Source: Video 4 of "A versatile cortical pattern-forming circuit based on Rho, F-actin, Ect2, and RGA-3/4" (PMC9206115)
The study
The authors study travelling waves of active Rho and F-actin at the cell cortex in oocytes and embryos of starfish and frog, and test how the Rho activator Ect2, the Rho GAP RGA-3/4 and F-actin contribute to them.

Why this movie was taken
It tests the role of actin assembly. A starfish (Patiria miniata) oocyte that has completed meiosis expresses extra wild-type Ect2, used to induce cortical Rho waves. GFP-rGBD reports active Rho (left panel in grey; cyan in the merge) and mCherry-UtrCH reports F-actin (right panel in grey; orange in the merge); the middle panel is the merge. At time 0 the chamber is perfused with 200 nM latrunculin B, an inhibitor of actin assembly, at a titrated dose; it stays present to the end. Confocal time-lapse, 6 s per frame; the printed clock (min:s, relative to perfusion) runs from -03:00 to 46:54. Scale bar 50 µm.

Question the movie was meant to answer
Does latrunculin B change the patterns of active Rho and F-actin at the cortex, and if so, how and when?

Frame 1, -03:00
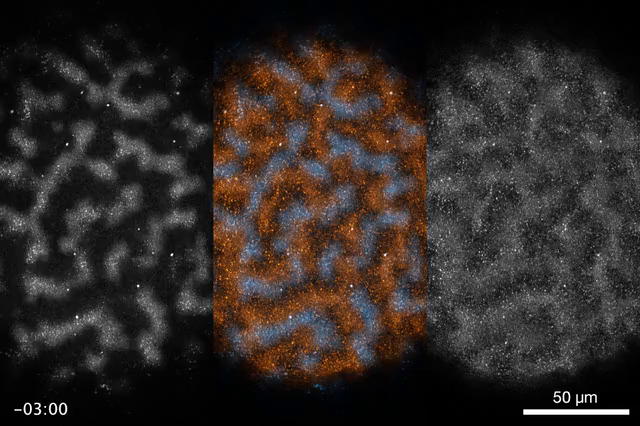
The cortex of this oocyte, the thin actin-rich layer under its plasma membrane, behaves as an excitable medium. In related work on starfish and frog cells, Ect2 loads Rho with GTP, and active Rho promotes its own further activation, so activity ignites locally and spreads. Active Rho also drives actin assembly, probably largely through formins, and the F-actin that follows helps shut Rho off (PMC4905281), with RGA-3/4 the likely GAP recruited by F-actin (PMC12324453). This delayed inhibition would leave a refractory zone behind each front and make Rho activity travel as a wave. Extra Ect2 pushes this post-meiotic oocyte into that regime.

Before any drug, the cortex is already strongly patterned. GFP-rGBD marks active Rho in short, curved and sometimes branching bands, roughly 8-10 µm across at the base and about 6 µm at half height, separated by broad zones with little Rho activity. UtrCH shows F-actin across the whole cortex with only modest modulation. F-actin is offset from the Rho bands but does not exclude them: place by place the two signals are essentially uncorrelated, because F-actin overlaps part of each band and peaks beside it. That fits actin following Rho by a fraction of a cycle, although one frame cannot show direction or timing.

Latrunculin B sequesters actin monomers, so a titrated dose should weaken the actin arm and test whether it shapes, limits or sustains the Rho waves.

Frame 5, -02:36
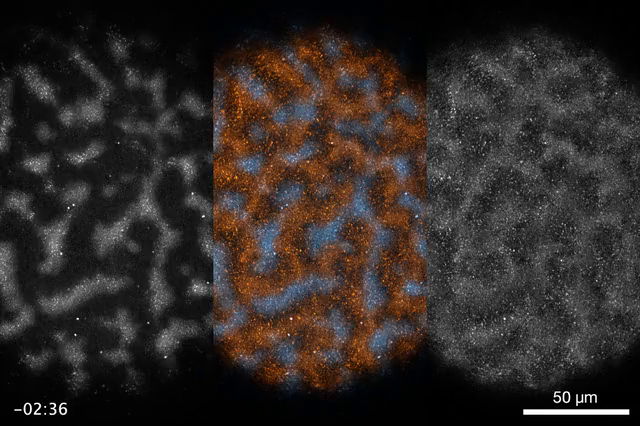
The cortex is now clearly propagating Rho activity rather than holding a fixed pattern. Within 24 s, Rho switches off along most of the territory it occupied and comes on in neighbouring cortex that was quiet. One long band near the lower side of the oocyte advances sideways by several micrometres, roughly 0.2-0.3 µm/s. Elsewhere, fronts meet and fuse into V- or Y-shaped junctions, while the long arc beside them breaks into fragments that fade.

UtrCH now supplies the timing missing from the first frame: F-actin appears raised along the tracks of the earlier Rho arc and of a neighbouring Rho band, after GFP-rGBD has largely left both. This supports actin assembly trailing Rho, and probably contributes to the refractory zone that makes fronts move on and break up when they run into recently active cortex. It does not prove that actin is the inhibitor. All of this precedes perfusion, so it is the baseline against which latrunculin B must be judged.

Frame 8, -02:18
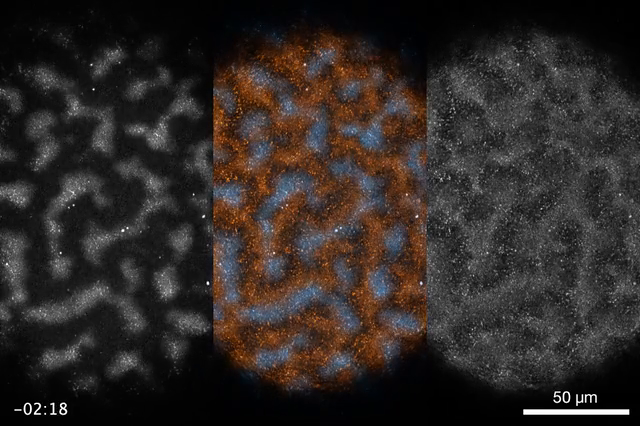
The excitable cortex keeps cycling, and Rho fronts are now splitting and reconnecting within seconds. The arm of the Y-shaped junction that ran toward the lower band loses active Rho in its middle first, so GFP-rGBD is left in two separate rounded patches. Rho activity elsewhere spreads across the gap between two neighbouring bands and joins them into one hooked front. The long lower band keeps moving in its earlier direction at roughly 0.3 µm/s, and its rear end links to an adjacent patch to form a chevron. Another small patch strengthens in quiet cortex nearby, either a fresh ignition or a spread from that band's end.

UtrCH is modestly raised along the lost arm of the Y, as if actin assembly follows the departing Rho there too. Fronts probably break where they meet cortex that is still refractory and join where it has recovered. This is still before perfusion, so rapid remodelling is normal here and cannot by itself mark a drug effect.

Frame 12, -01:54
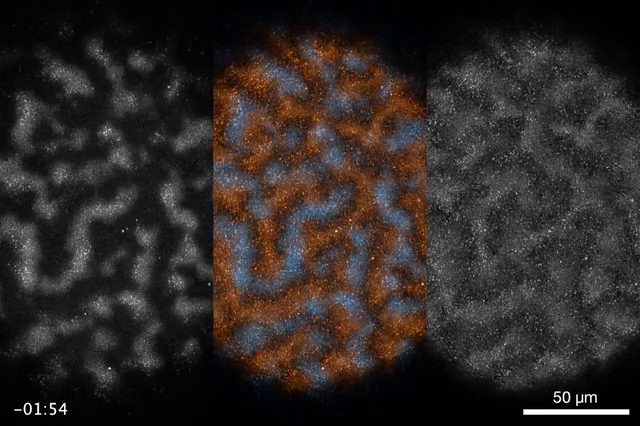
The excitable cortex has reassembled its Rho fronts within 24 s, building a long wave from pieces. Active Rho spreads from one patch left by the broken Y arm and links first to the inner end of the neighbouring hooked front and to a patch beside it. That new band then joins the tall band opposite, leaving one U-shaped front roughly 100 µm long. Meanwhile the original hook fragments and the long lower band dims and breaks up. Patches on the other flank fuse into a wavy front that is already thinning.

UtrCH now gives the clearest evidence so far of actin following Rho: faint F-actin bands retrace the former hook, the Y arm and the lower band, where GFP-rGBD was high 24 s earlier. The new U largely runs through cortex between these tracks, as expected if recently active cortex is refractory, though that cause is still inferred. Drug has not yet been added.

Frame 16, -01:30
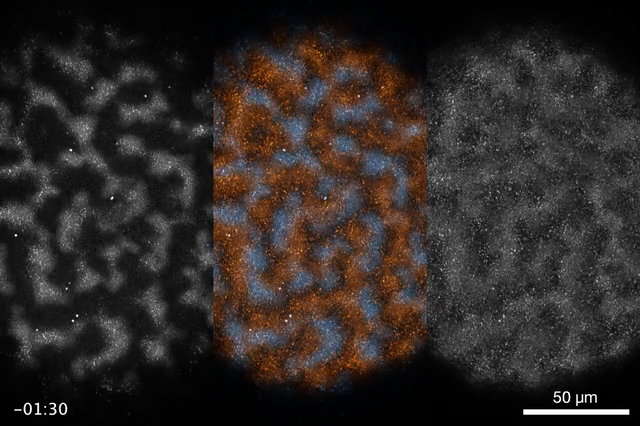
The excitable cortex dismantles the U-shaped Rho front it had just built. The U holds for about 6 s, then GFP-rGBD signal drops near its base, cutting it into a J-shaped piece and a separate patch. The slanting upper arm breaks away next and spreads into a broad, dim patch about 20-25 µm across, so Rho activity there loses its sharp front before fading. Elsewhere the cortex rebuilds: the neighbouring tall band curves over and joins a strengthening patch, nearly enclosing quiet cortex, while patches near the lower edge merge into a hooked front.

UtrCH rises faintly along parts of the former U. F-actin also occupies much of the newly enclosed quiet zone but is lower at its centre, perhaps because that cortex was active longest ago and its actin is turning over. These contrasts are weak. Before any drug, then, this cortex makes and breaks long fronts within tens of seconds, probably as each meets a different state of recovery.

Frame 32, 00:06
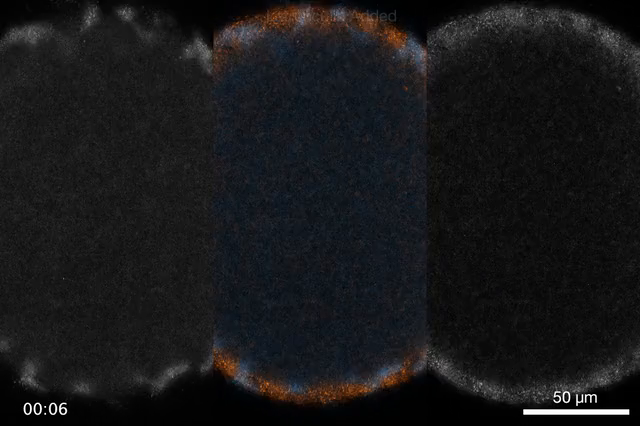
The cortex keeps cycling until perfusion, and its Rho pattern partly repeats. By -00:12, active Rho again forms an L-shaped band, a hook near the lower edge and a near-ring around quiet cortex, close to where they stood at -01:30. This suggests a local period of roughly 80 s, with each patch refiring once its inhibition decays. In between, Rho builds a large hooked front at about -01:00, then leaves it; by -00:42 UtrCH is raised along that track, so actin assembly again trails Rho.

At 00:06, within seconds of perfusion, the focal plane cuts deeper into the oocyte, so the dark centre is cytoplasm, not cortex stripped of Rho and actin. Where the section still crosses cortex at the rim, GFP-rGBD remains in discrete patches and UtrCH in a near-continuous layer, often stronger between them. Rho activity and F-actin therefore persist, and this frame shows no latrunculin effect yet; the drug has probably barely entered.

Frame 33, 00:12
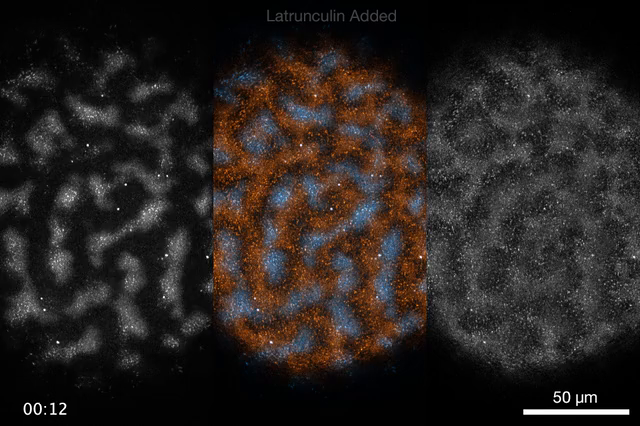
Twelve seconds after perfusion, the cortex still runs its Rho-actin pattern and shows no clear response to latrunculin B. The confocal section is back on the cortical surface, and both layers reappear at once. This confirms that the dark centre at 00:06 was a deeper section, since a depleted actin cortex would not rebuild in 6 s.

Active Rho again fills short, curved bands roughly 8-10 µm wide, some linked into longer chains. UtrCH marks a continuous F-actin meshwork that is strongest between them. Some bands have F-actin close along one flank and a strip low in both signals along the other, as expected if Rho advances into recovered cortex and leaves new actin behind, though one frame cannot give direction.

The bands look somewhat more broken up than at -00:12, but fronts split this often before the drug. Latrunculin B has probably only begun to enter and sequester monomers, and existing filaments must also turn over before the meshwork thins.

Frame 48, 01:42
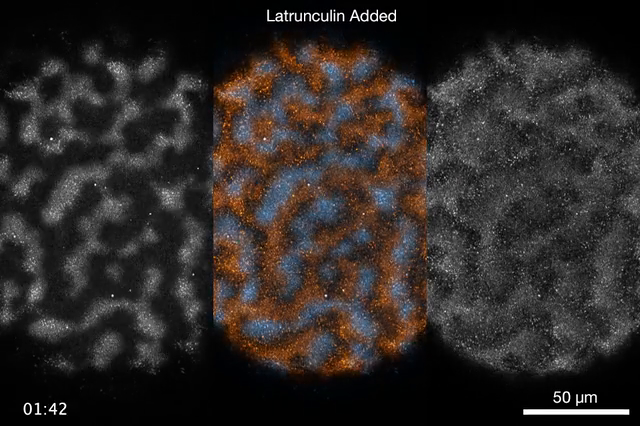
The cortex is still excitable about 100 s into latrunculin B, with Rho activity igniting, spreading and clearing at close to its pre-drug rhythm. One upper focus shows this: a patch of active Rho opens into a ring about 20 µm across by 00:24 as its centre switches off, the signature of a wave leaving refractory cortex behind. The same region refires as a small patch at 01:12, broadens by 01:24 and gives way to ring-like fronts by 01:42. That repeat of roughly 72 s is near the earlier estimate of 80 s, so delayed inhibition still works.

Elsewhere a long arc assembles by 01:00, then breaks up, leaving a broad segment at 01:42. UtrCH still marks F-actin between Rho bands, with somewhat deeper gaps from about 00:48 to 01:24. Latrunculin could be starting to thin the meshwork, but the centre dims in those same frames and then recovers, probably as focus drifts after perfusion, so actin loss is not established. Rho bands are no wider than before, and their peaks have only just returned to the pre-drug level.

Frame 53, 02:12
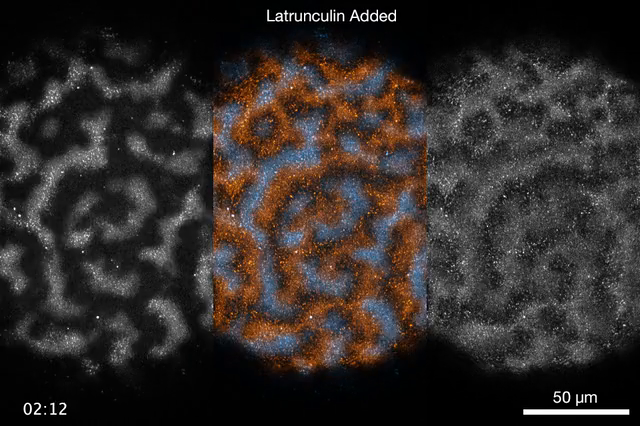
The cortex still propagates and regenerates Rho waves 2 min into latrunculin B. The broad Rho segment lengthens by 01:48, loses its inner end, and sweeps outward at about 0.3 µm/s, the pre-drug speed. It joins a band on the oocyte's flank and by 02:12 forms one front nearly 100 µm long. Behind it, central Rho patches merge, break up and curl into a partial ring.

UtrCH marks an F-actin band hugging the inner, trailing side of the long front, so Rho still drives actin assembly in its wake. In the upper cortex, a Rho ring opens and breaks up, leaving an F-actin ring with an actin-poor centre where a small Rho patch fires from 02:06. That fits excitability returning first where actin has cleared, though other inhibitors could recover there too.

F-actin waves are now starting to strengthen: their peaks stand about a fifth above the pre-drug level and Rho peaks about a tenth, while the gaps in both signals are back near their earlier values. Refocusing alone should have raised gaps and peaks together, so this is probably the first change in the system after latrunculin, and it is a stronger wave rather than a loss of actin.

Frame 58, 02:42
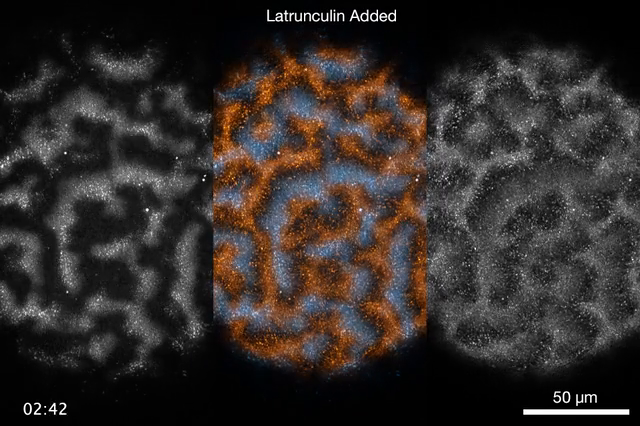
The cortex still couples Rho to actin assembly at 02:42, but its newest Rho front has stalled. The outer arm of the central partial ring shifts outward and joins the lower limb of the old flank front by 02:24, making an arch roughly 100 µm long. It then barely advances for 18 s, while its lower end detaches and shortens. UtrCH shows an F-actin ridge just outside the arch, along the track the previous front held at 02:12, so this recently active cortex is probably still refractory.

The small upper focus shows the sequence more directly: Rho fires in the actin-poor centre, spreads outward, and F-actin rises at that centre by about 02:24, still visible there at 02:42.

Both waves keep strengthening. Across the cortex, F-actin peaks are now almost 30% and Rho peaks about 17% above their pre-drug level, with the gaps little changed, so F-actin strands look better defined. Rho bands are brighter rather than wider. This could be an early latrunculin effect; the stall itself needs no drug, because front collisions can cause it.

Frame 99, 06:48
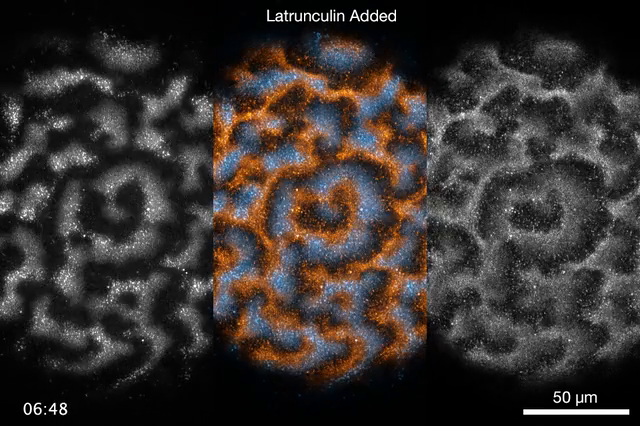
Latrunculin B has now probably reshaped the excitable cortex: it runs stronger waves with longer fronts, and its centre holds a well-formed wave source. The source has been recognisable since about 03:30. A short U of active Rho widens from about 22 µm at 05:42, its ends curl together into a heart shape by 06:24, and the outer ring travels outward at roughly 0.2 µm/s. The inward cusp remains and seeds the next U, resembling a pair of counter-rotating spirals. The local period is about 84 s, slightly longer than before. Repetition itself is not new, since the pre-drug cortex also refired in place every 78 s; what has changed is that fronts break less, with about a fifth fewer free wave ends.

UtrCH shows F-actin trailing inside the ring by about 22 s, the pre-drug delay, with an actin-poor strip ahead of the front. F-actin peaks now stand about 50% and Rho peaks about 30% above baseline, while the gaps in both are nearly as before. F-actin contrast has thus almost doubled because the strands strengthened, not because actin vanished. Untreated oocytes in another recording of this study keep steady contrast for 12 min, which favours a drug effect. Partial actin inhibition may let cortex recover more fully, so each Rho pulse is stronger and drives more assembly, but that cause is inferred. Away from this source, Rho stays in shorter bands.

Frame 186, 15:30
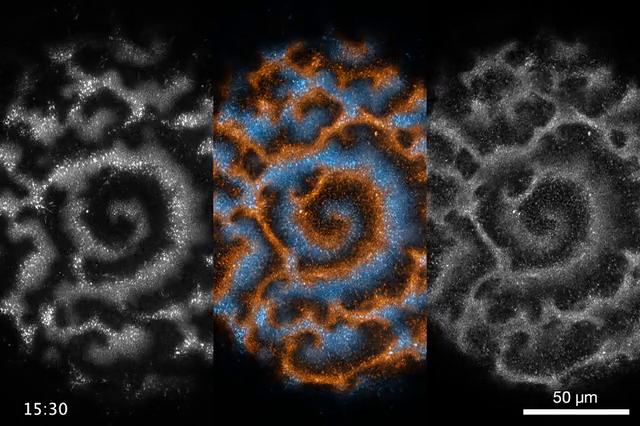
The cortex has become more orderly 15 min into latrunculin B: the repeating source is now a single-armed spiral of active Rho about 60-65 µm across. Its inner tip turns once in about 90 s, so the 15:30 pattern closely matches 14:00. Successive turns lie about 20-23 µm apart, giving an outward speed near 0.25 µm/s, a little below the typical pre-drug front speed of about 0.3 µm/s. Free wave ends across the cortex have fallen to about 60% of their baseline number. The paired tips suggested at 06:48 no longer stand out; one probably came to dominate.

UtrCH still shows F-actin along the inner, trailing side of the Rho arm, so this dose leaves Rho-driven assembly working. Rho peaks are about 40% above baseline with bands no wider, and narrow F-actin ridges outline wave territories. One ridge shows its likely origin: the spiral meets a neighbouring front, Rho narrows to a thin line by about 15:06, and F-actin marks that line at 15:30.

Weaker inhibition of Rho may stabilise the spiral: in a model of starfish Rho waves, lowering inhibition replaces small wave domains with large spirals (PMC8484676). Spiral sources can also persist unaided, and this movie has no untreated control.

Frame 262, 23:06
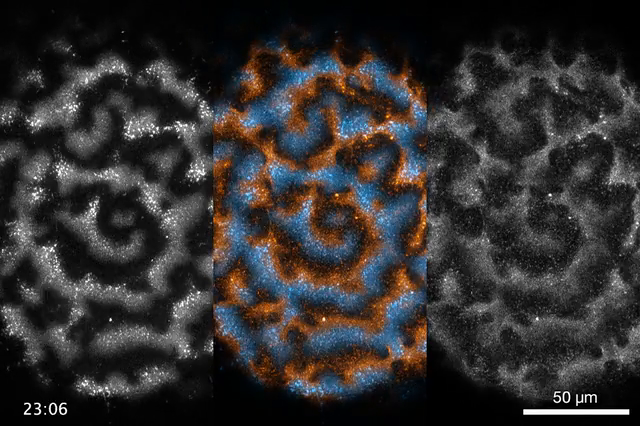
The cortex now runs on a few repeating sources; its order peaked a few minutes ago and is starting to loosen. Around 18-21 min the central spiral commanded most of the field, and free wave ends fell to about 40% of their pre-drug number; by 23:06 they are rising again. The spiral persists in the same region and still repeats about every 90 s, with 23:06 nearly matching 21:36. Its rings are less smooth, but Rho fronts stack below it almost to the oocyte's edge, about 20-22 µm apart, where separate curled fronts ran at 15:30. A local period and speed (about 0.24 µm/s) this stable suggest that excitation and recovery are little changed.

The core now fires differently: a small Rho spot ignites in its quiet centre by 22:54; in the preceding cycle, such a spot joined the arm and opened into a loop. A neighbouring focus also appears at 22:24 and broadens by 23:06, as the previous cycle's ring moves outward. Such extra ignitions near the tip could begin to break the spiral.

UtrCH still shows F-actin between Rho fronts, about a tenth dimmer than at 15:30 but with undiminished contrast. Bleaching could account for a loss that small, since untreated oocytes dim at least as fast, so it does not show that latrunculin B is limiting actin build-up. Rho activity has not fallen with it.

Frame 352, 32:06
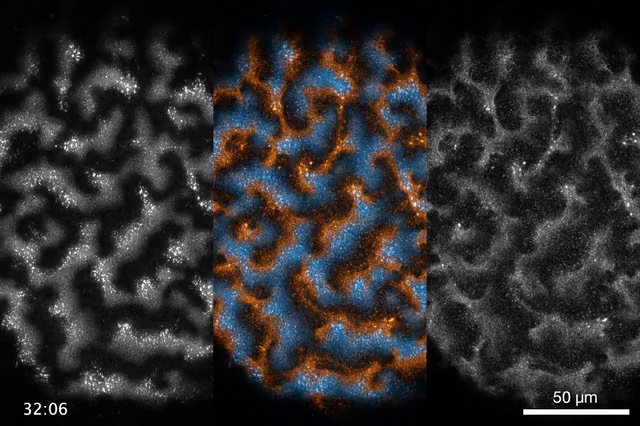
The cortex has lost its dominant spiral but kept its rhythm, so latrunculin B has not locked it into one ordered state. The rings round the centre break into shorter pieces from about 24 min, and by 28-30 min free wave ends are back near their pre-drug number. Where the central spiral turned at 23:06, several short Rho fronts now join, break and refire. A diagonal front there drifts outward and fragments as a new one assembles behind it, and 32:06 nearly matches 30:36, so the local period is still about 90 s. A smaller source on one flank ignites a Rho spot inside its outgoing ring at 31:42, and only near the lower edge do fronts stay stacked, about 20 µm apart.

UtrCH shows crisp F-actin ridges around actin-poor gaps. In the upper cortex, a Rho front squeezes to a thin line by 31:42, then F-actin marks it. Rho peaks are still about a third above baseline and F-actin contrast is more than twice its baseline value, so wave strength and wave order have come apart: the cortex is as fragmented as before the drug, yet each pulse is larger.

The large spiral was probably broken up by core drift, extra ignitions or rival sources, which weakens my idea that partial actin inhibition stabilises it.

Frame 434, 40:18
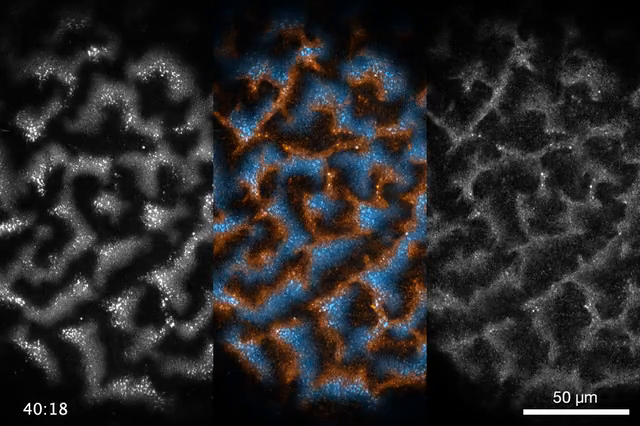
The cortex 40 min into latrunculin B still runs as a mosaic of small, repeating Rho sources, with none regaining control of the oocyte. The 40:18 pattern closely matches 38:48, so the local period holds near 90 s. In the centre, an isolated Rho patch fades inside a front that curls around it into a U by 39:24; the limbs fuse and break, and a patch refires there by 40:06. A diagonal front beside it drifts outward, thins, and is replaced from behind. The stacked fronts near the lower edge have given way to differently oriented bands.

Actin assembly also keeps pace. A lower Rho patch fades by 39:42 inside a new arch of active Rho; UtrCH rises where it had been, then largely clears. Two upper Rho fronts narrow to lines, probably on meeting neighbours, and leave F-actin ridges. F-actin still peaks about 20 s after Rho, as it did before perfusion, so the extra time in each cycle falls in the recovery that follows, not in the actin response.

Compared with the pre-drug meshwork, F-actin forms slightly thinner strands around emptier gaps, while Rho bands are brighter but no wider. Partial actin inhibition has probably sharpened this contrast without stopping excitability. The slower cycle is weaker evidence, because an untreated oocyte in another recording of this study slows by a similar amount within 12 min.

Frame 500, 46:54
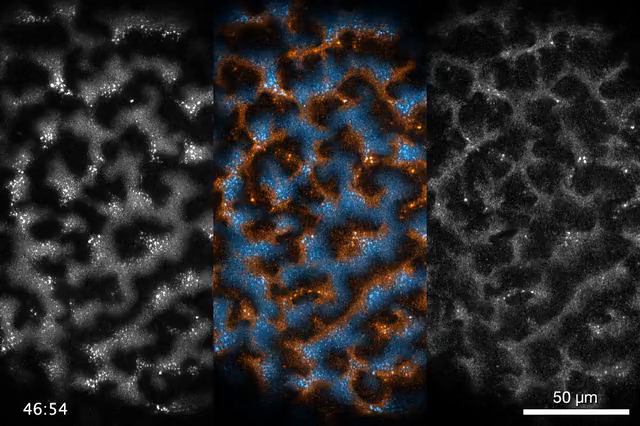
The cortex ends the movie still excitable: 47 min of latrunculin B has neither stopped Rho waves nor uncoupled F-actin from them. In the centre, an arch of active Rho retracts into a broad patch by 46:00. Its smooth side spreads while its punctate side shrinks, and by 46:54 a ring about 35-40 µm across surrounds quiet cortex with a small Rho remnant inside. GFP-rGBD thus appears smooth where Rho is newly activated and punctate where it is ending, perhaps at membrane foci that inactivate late. Puncta fall almost entirely in the declining part of each Rho pulse, as F-actin nears its peak. A weaker form of this bias was present before perfusion and appears in untreated oocytes, so it belongs to the wave itself and has only grown here. The pattern partly matches 45:24, so the period remains near 90 s.

UtrCH lines the trailing side of the outward-moving diagonal front, so Rho still drives actin assembly. Overall, from about 2 min, Rho pulses grew stronger and F-actin became sharper strands around emptier gaps, while Rho band width and wave spacing hardly changed. This suggests that partial actin inhibition raises the amplitude of the waves more than it alters their geometry. The large spiral was temporary, and slow drift remains possible without a matched control.

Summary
The cortex of this oocyte is an excitable medium. Ect2-driven Rho activation probably reinforces itself, while delayed inhibition, including F-actin and perhaps RGA-3/4, switches Rho off and leaves refractory cortex behind each front. Before perfusion (-03:00 to 0), active Rho travels as short bands that break and rejoin within seconds and refire in place about every 78 s. F-actin peaks about 22 s after Rho but stays a broad, weakly modulated meshwork.

For the first 90 s in latrunculin B, waves continue with little clear change. From about 2 min, Rho and F-actin pulses both strengthen; by 7 min F-actin peaks are about 50% and Rho peaks about 30% above baseline, while the gaps are nearly as before. Fronts also join into longer ones. A central source, visible from about 03:30, becomes a spiral about 60-65 µm across by 15:30, turning every 90 s. Order is greatest near 20 min, then the spiral breaks up from about 24 min, and small sources run the cortex to 46:54. Excitability survives partial actin inhibition, with front speed near 0.25-0.3 µm/s throughout.

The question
Both patterns change after latrunculin B, from about 2 min. Rho peaks rise by about 40% by 15-23 min and stay above baseline to the end. F-actin contrast doubles by 10 min and keeps rising as gaps empty, and the strands become slightly thinner (about 5.5 to 4.8 µm). Rho bands brighten but do not widen (about 6 µm at half height), and wave spacing stays near 19 µm. The longer fronts and the spiral are temporary. The cycle lengthens from about 78 to 90 s, but F-actin still follows Rho by about 20 s, so the recovery part grows. The drug therefore probably strengthens and sharpens the waves rather than abolishing them. Elsewhere, local latrunculin raised both amplitude and wavelength of Rho waves (PMC4905281); here only amplitude clearly rises.

The movie answers whether and when the patterns change, but only partly why. It shows one oocyte, without a vehicle control or washout. Untreated oocytes in another recording keep steady wave contrast for 12 min, which supports a drug effect on amplitude. One of them also slows from about 89 to 98 s, and F-actin brightness fades there too, so the slower cycle and the late dimming of UtrCH cannot be assigned to latrunculin.

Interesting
1. F-actin forms narrow ridges where Rho fronts narrow to lines, apparently on meeting (15:06-15:30, 31:42, 40:18). Colliding waves may concentrate actin assembly or push filaments together. The sequence is fairly sure, the mechanism not. Photobleaching ridges and tracking actin speckles would separate assembly from flow.

2. GFP-rGBD puncta mark the declining side of Rho pulses, where F-actin nears its peak, while the spreading side is smooth. The bias exists before the drug and in untreated oocytes, and grows steadily here to 46:54. Rho may persist in membrane clusters that inactivate late, or the probe may aggregate. I am confident of the pattern, not the cause. A second Rho sensor, a non-binding rGBD mutant and TIRF imaging with membrane markers would test this.

3. The in-focus cortex enlarges slightly: the kymograph edge moves outward, and cortex nearly fills the field by 46:54. Losing actin may lower cortical tension and let the oocyte flatten, which could itself alter waves. Focus drift is equally possible, so confidence is low. Z-stacks and micropipette aspiration, with vehicle controls, would decide.

